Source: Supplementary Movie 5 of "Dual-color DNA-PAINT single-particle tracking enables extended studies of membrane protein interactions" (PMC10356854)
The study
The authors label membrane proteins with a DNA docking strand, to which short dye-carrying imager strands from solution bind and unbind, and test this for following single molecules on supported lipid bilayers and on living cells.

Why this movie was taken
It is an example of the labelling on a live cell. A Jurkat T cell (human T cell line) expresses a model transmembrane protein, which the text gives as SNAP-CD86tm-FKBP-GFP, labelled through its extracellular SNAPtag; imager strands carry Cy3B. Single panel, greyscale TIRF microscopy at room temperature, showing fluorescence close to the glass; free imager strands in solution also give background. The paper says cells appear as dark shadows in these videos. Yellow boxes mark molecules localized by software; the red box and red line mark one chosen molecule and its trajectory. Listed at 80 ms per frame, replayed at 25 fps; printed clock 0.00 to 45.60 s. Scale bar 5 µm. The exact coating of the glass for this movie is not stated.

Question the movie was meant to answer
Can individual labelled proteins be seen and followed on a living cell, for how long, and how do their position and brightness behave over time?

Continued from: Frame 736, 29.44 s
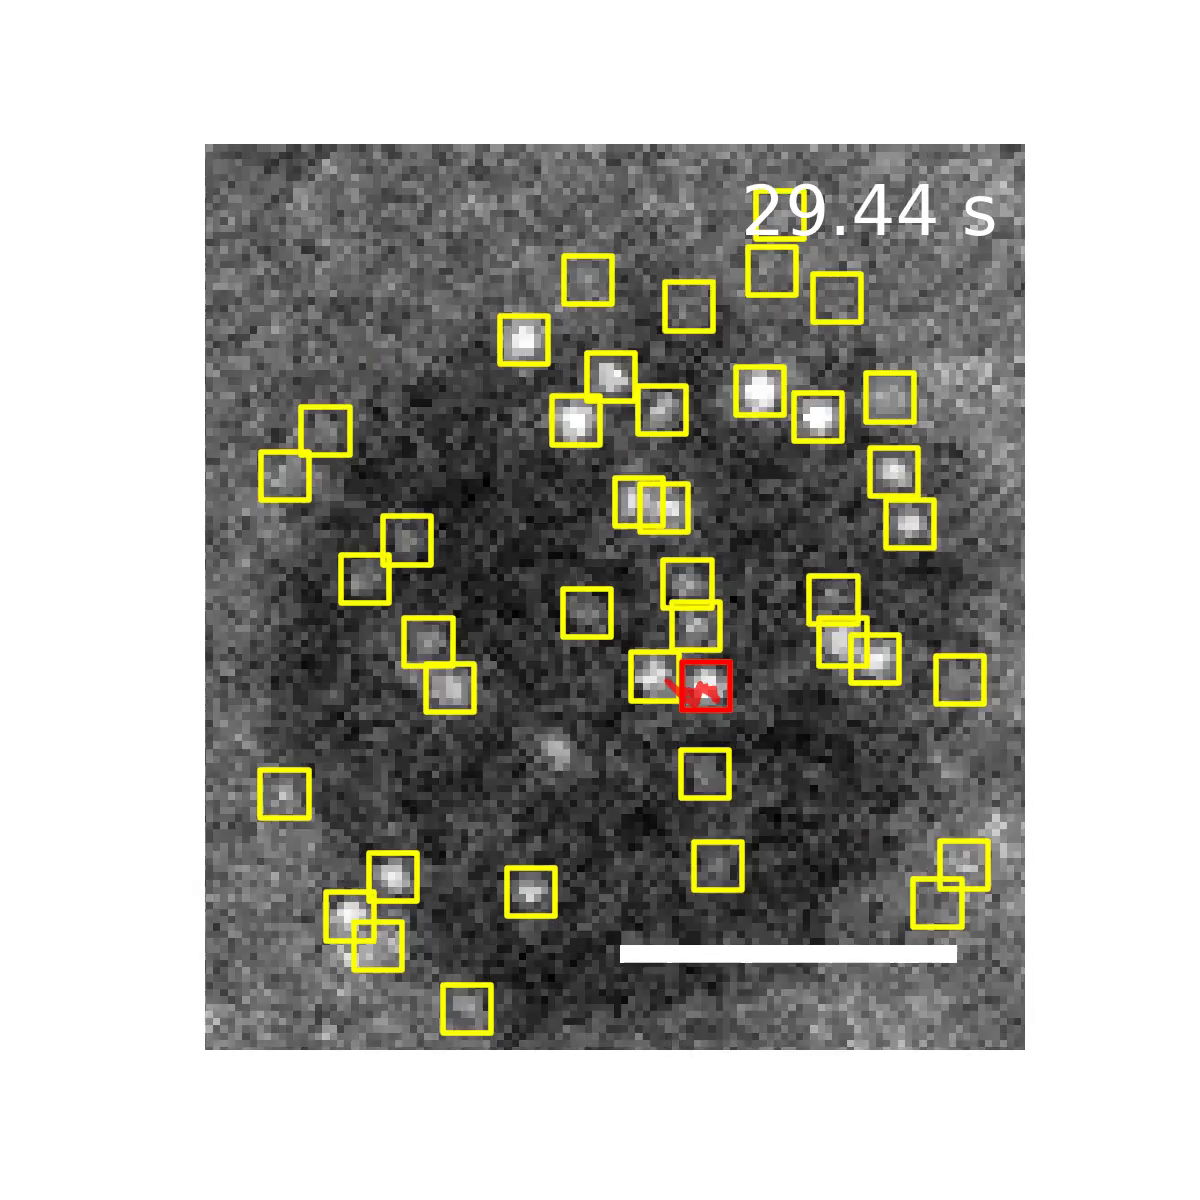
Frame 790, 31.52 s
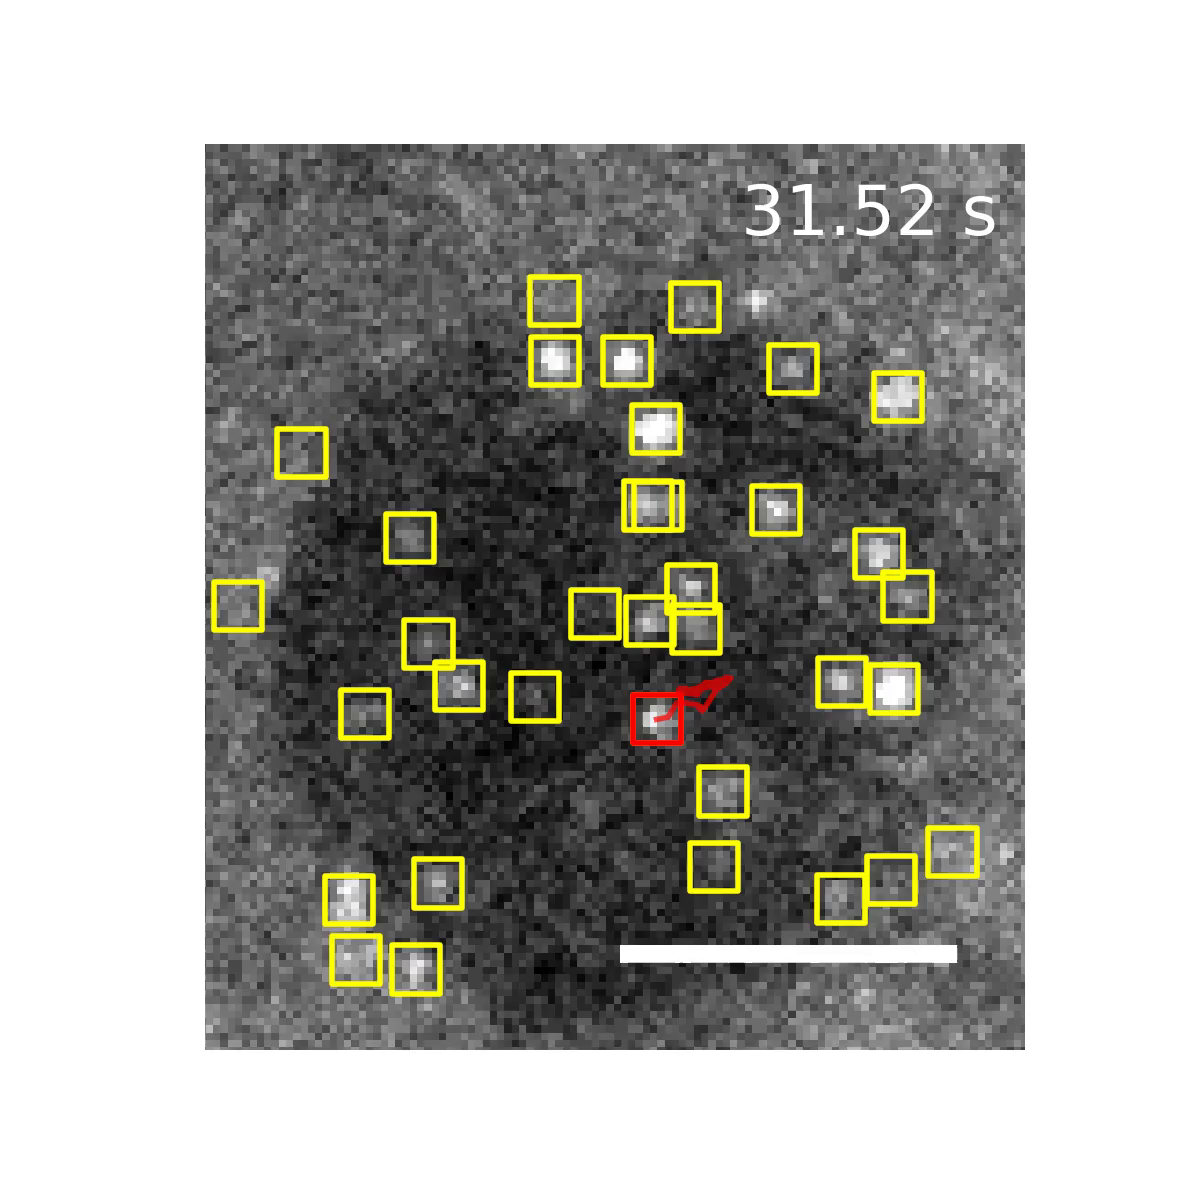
The selected protein moves more freely, with one short rest. It wanders within about 0.4 µm and is back at its starting point at 30.08 s, moves about 0.45 µm left by 30.24 s, stays within about 0.2 µm until 30.88 s, swings back by about 0.4 µm, and finally runs left to end about 0.9 µm from where it began. Its short steps give about 0.12 µm²/s and longer ones 0.07, so its earlier slowness was not a fixed property. Brief hindrance fits, but so does chance. Its companion stays resolved and creeps about 0.8 µm away toward the fixed central spots, so a label swap is unlikely here.

At the original fixed site, dimmer since 24 s, the signal falls again near 29.8 s and reaches background by about 31.4 s. Stepwise loss of its remaining dyes, by unbinding or bleaching, would look like this; the held molecule leaving is also possible.

The lingering central pair draws closer, blurring into one elongated signal by 30.48 s and remaining within about 0.2 µm at 31.52 s. Shared confinement or weak association is possible, but dimerization is not shown. At the right, a protein apparently travels about 1.4 µm inward from the margin. At the upper margin, a bright pair merges at 29.76 s and separates by 30.08 s, again a crossing.

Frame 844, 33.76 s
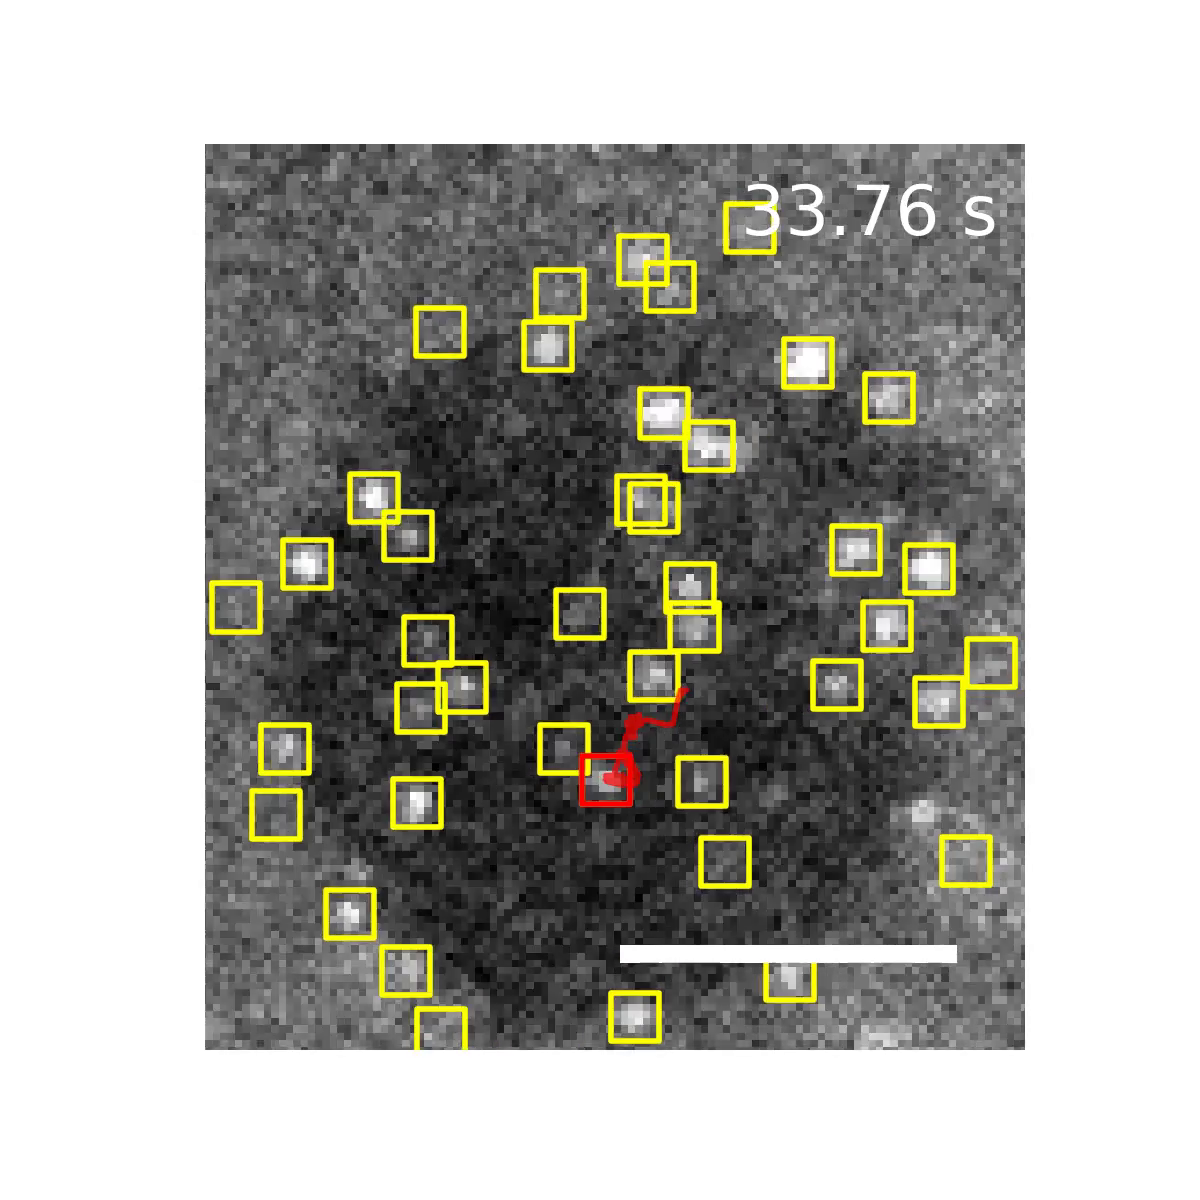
The selected protein now moves faster through the membrane, in bursts. It doubles back by about 0.8 µm by 32.32 s, shifts little until 32.64 s, moves about 0.9 µm by 32.96 s, then swings by up to 0.5 µm around its new place before ending 1.2 µm from where it began. This averages roughly 0.2 µm²/s, somewhat above the original bright molecule, so its earlier slowness was probably temporary. Hopping between actin-bounded patches would look like this, but so could chance. Its companion stays at least 0.8 µm away, creeping at about 0.04 µm²/s, so a swap between these two is unlikely.

The original fixed site, dark since about 31.4 s, lights up faintly again by about 32.5 s within roughly 0.05 µm of the same place. A fresh imager binding to the same held molecule is the simplest reading, though another molecule stopping there is possible.

The lingering central pair stays within about 0.4 µm at nearly the same place, strengthening the case for shared confinement, though not dimerization. Above it, two bright proteins merge by 32.96 s; a second spot at 33.76 s may instead be a third protein arriving.

Near the upper left margin, two bright molecules become visible, at 32.32 and 33.36 s. Fresh imager binding, or entry of already labelled protein, could explain them.

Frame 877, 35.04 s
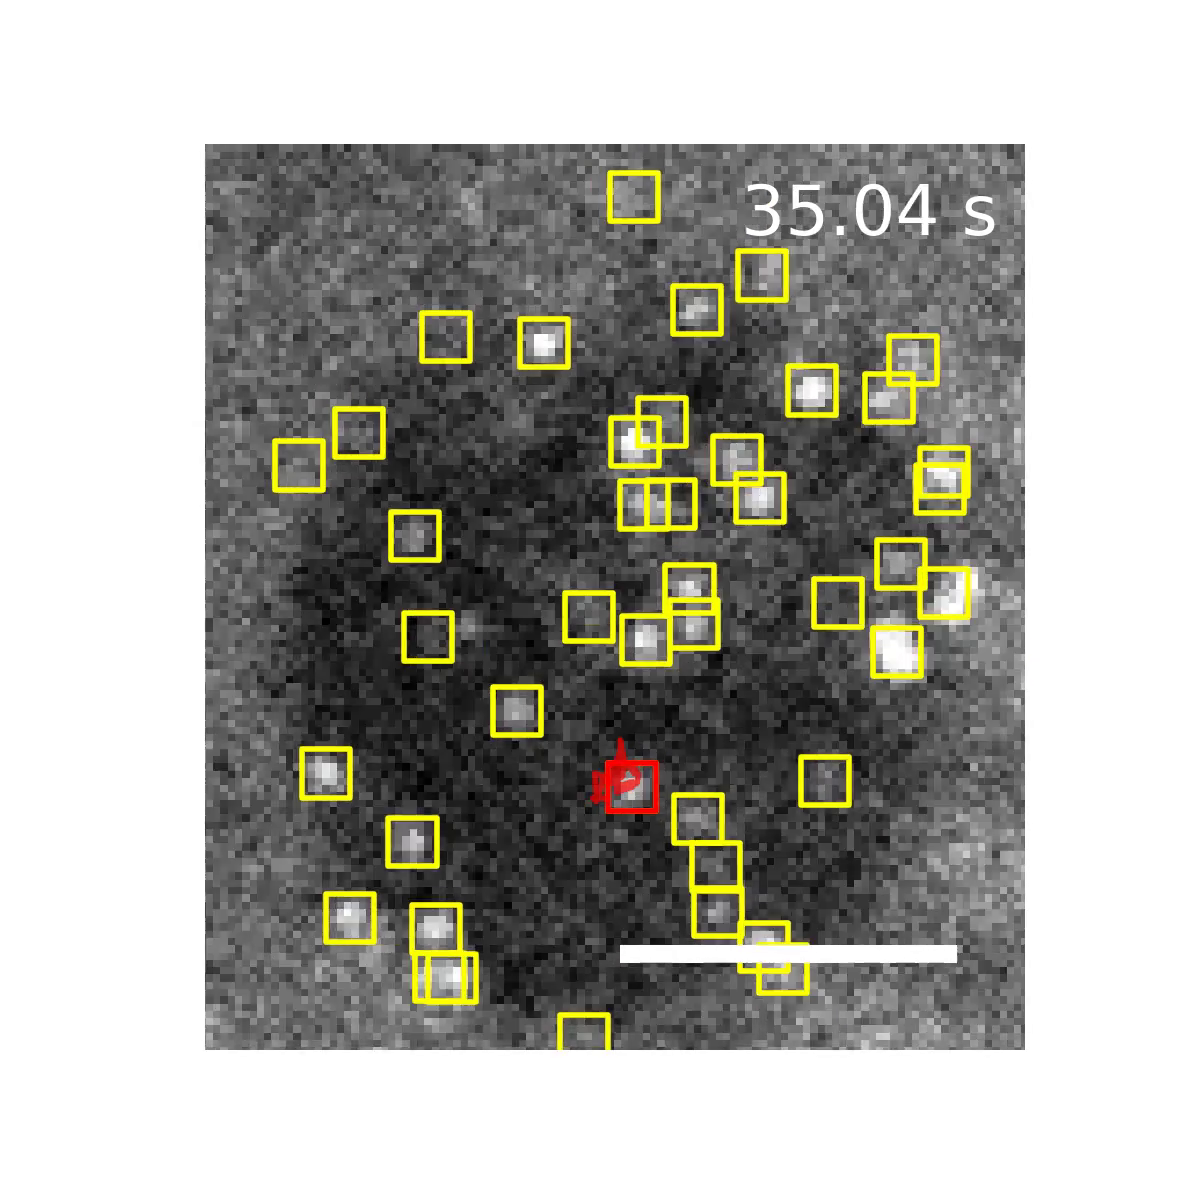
The selected protein now seems held in a small patch of membrane. It keeps moving, shifting 0.3-0.5 µm between sampled moments, but repeatedly turns back and ends only about 0.4 µm from its start. Free diffusion with such steps would usually carry it nearer 1 µm, so temporary corralling by cortical actin gains some support, though localization error and chance remain. Its companion creeps about 0.5 µm further away.

Above the lingering central pair, which stays close but resolved, bright proteins overlap at 34.16 s, then spread into four spots by 34.80 s, so several dyes were superimposed.

At the right margin, one bright pair fuses at 34.56 s and separates by 34.80 s. Just below, converging spots become one signal from 34.56 s, brightest at 35.04 s; shared confinement or membrane nearer the glass could explain this, and clustering is not shown.

The bright upper-left molecules give way to faint spots, probably through imager unbinding, bleaching or departure.

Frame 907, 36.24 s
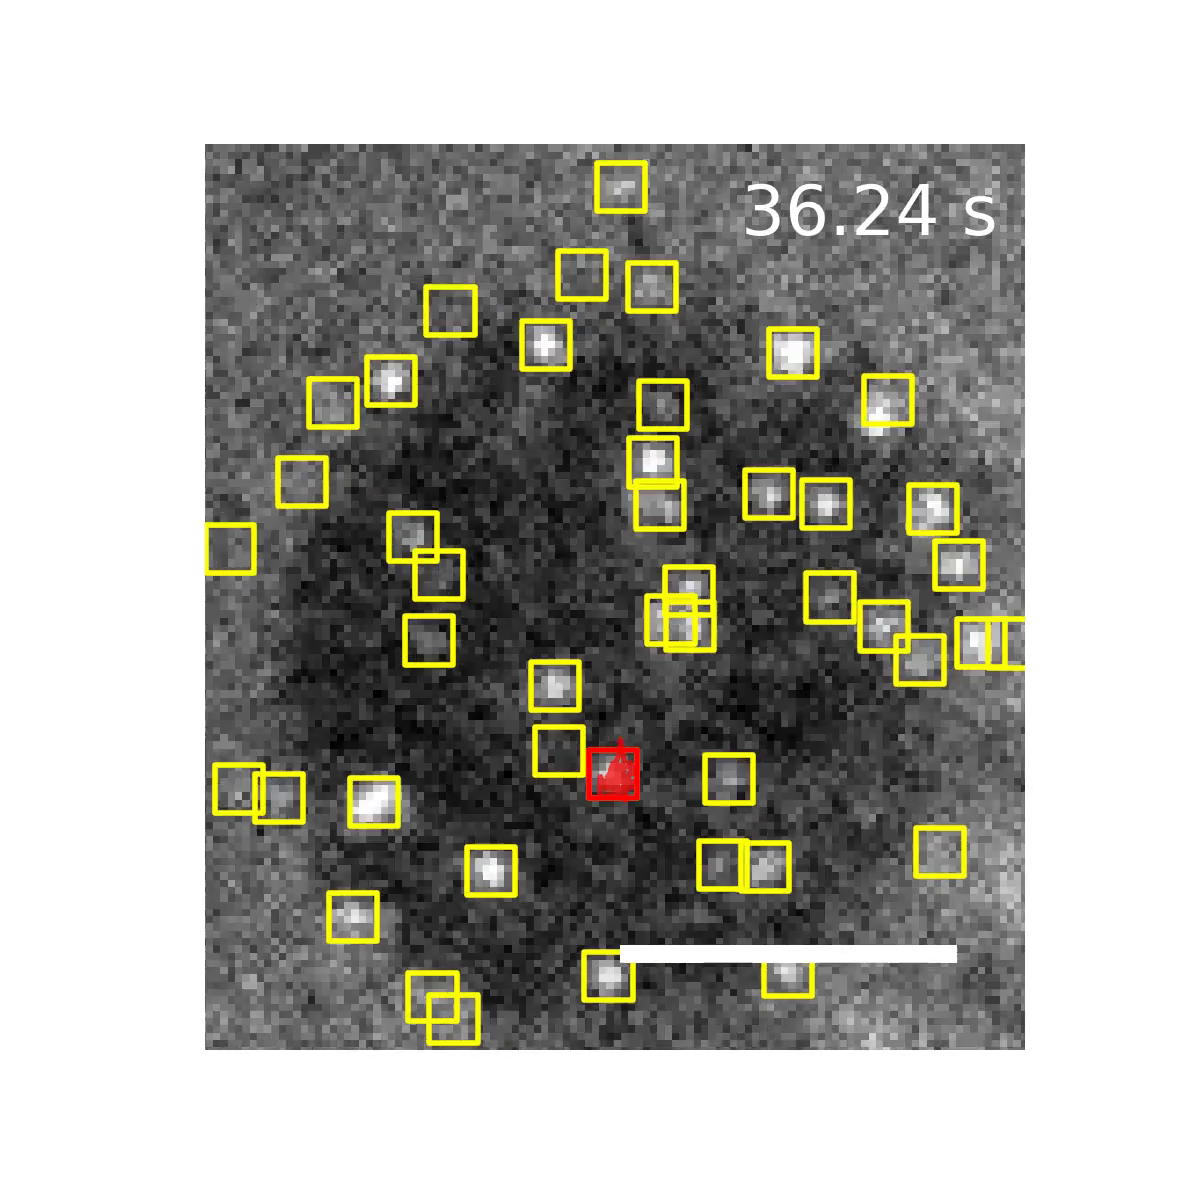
The selected protein stays in the same small patch of membrane for another 1.2 s. It shifts by 0.1-0.4 µm between sampled moments, keeps turning back, and ends only about 0.3 µm from where it began, its track retracing the same patch. Free diffusion at its recent 0.2 µm²/s would typically carry it about 1 µm, so temporary confinement gains support. Actin corralling is plausible, but weak binding plus localization error on this dim spot would look similar.

At the right margin, the intense signal separates into dimmer spots by 35.44 s, so overlapping dyes probably made it bright, weakening the case for clustering. Upper right of centre, two proteins converge from about 1.1 µm, overlap at 36.00 s and are nearly 0.9 µm apart by 36.24 s, another crossing. The lingering central pair yields only one detected spot from 35.44 s, through overlap, imager loss or departure. At the left, two proteins merge into one bright signal at 36.24 s, which alone does not show binding.

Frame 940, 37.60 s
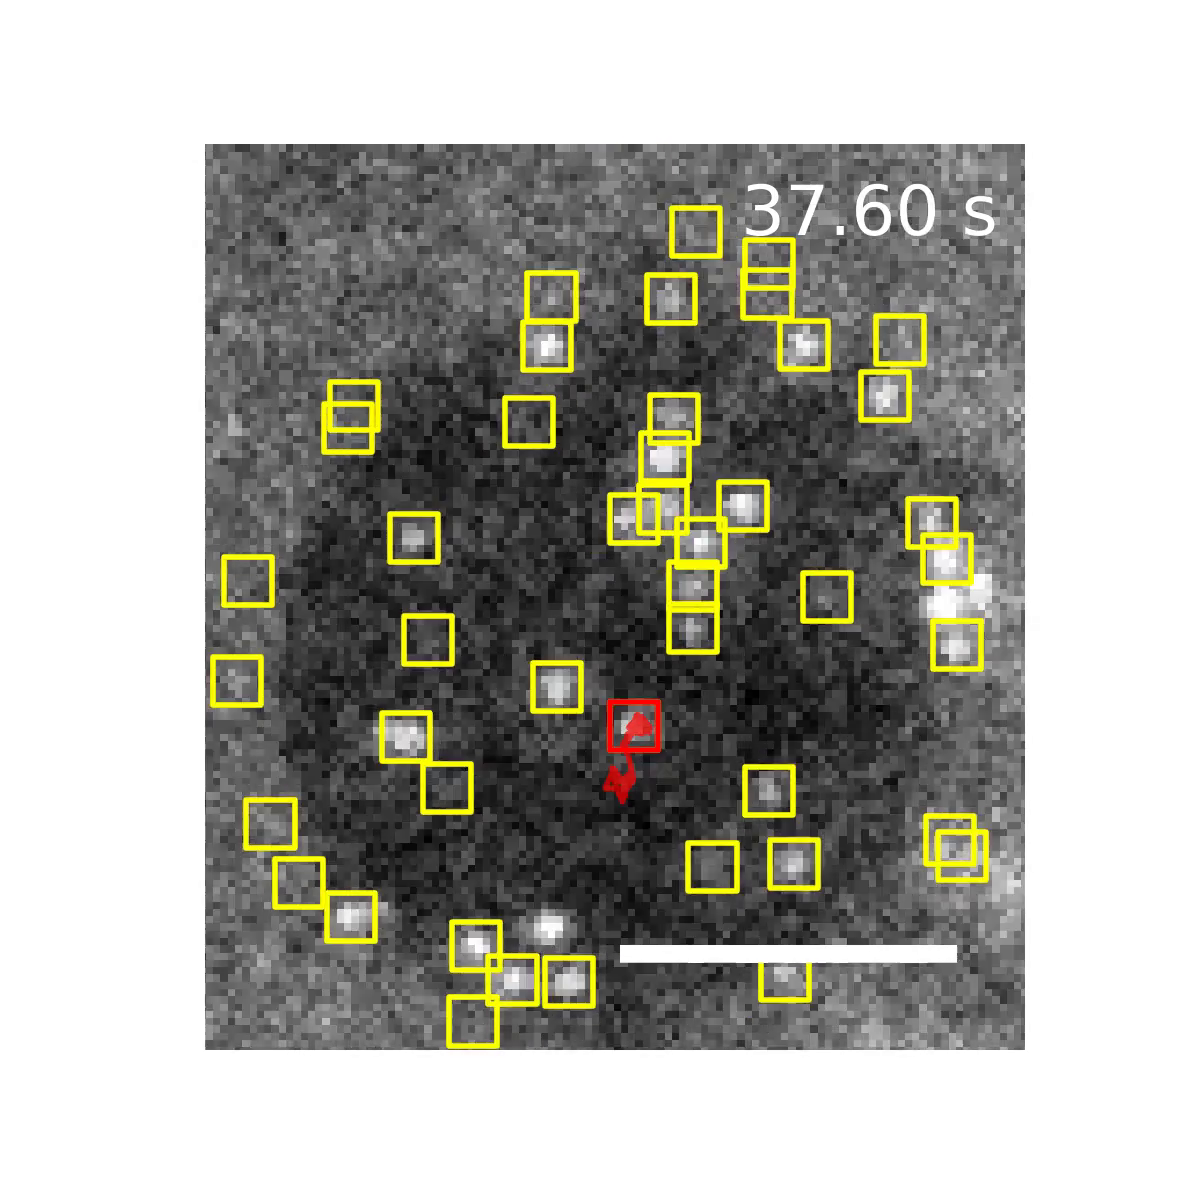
The selected protein breaks out of its small patch and soon settles in a second one. It moves nearly 1 µm between 36.24 and 36.64 s, drifts back about 0.4 µm, then stays within about 0.3 µm to 37.60 s. Two compact regions of track joined by a thin stretch are what hopping between actin-bounded compartments should produce, so temporary confinement gains support, although the second stay is brief and chance remains possible. No other detected spot meets the protein during the move, so a label swap is unlikely.

At the left, the merged pair separates to over 1 µm by 36.64 s, then apparently merges brightly again by 37.60 s. Upper right of centre, the pair that had crossed reunites for about half a second before two spots reappear. Such repeat meetings are expected among slow neighbours; shared confinement or weak attraction is possible, but no stable dimer is shown. At the right margin, several bright signals crowd together, some unboxed; only later separation could argue against clustering.

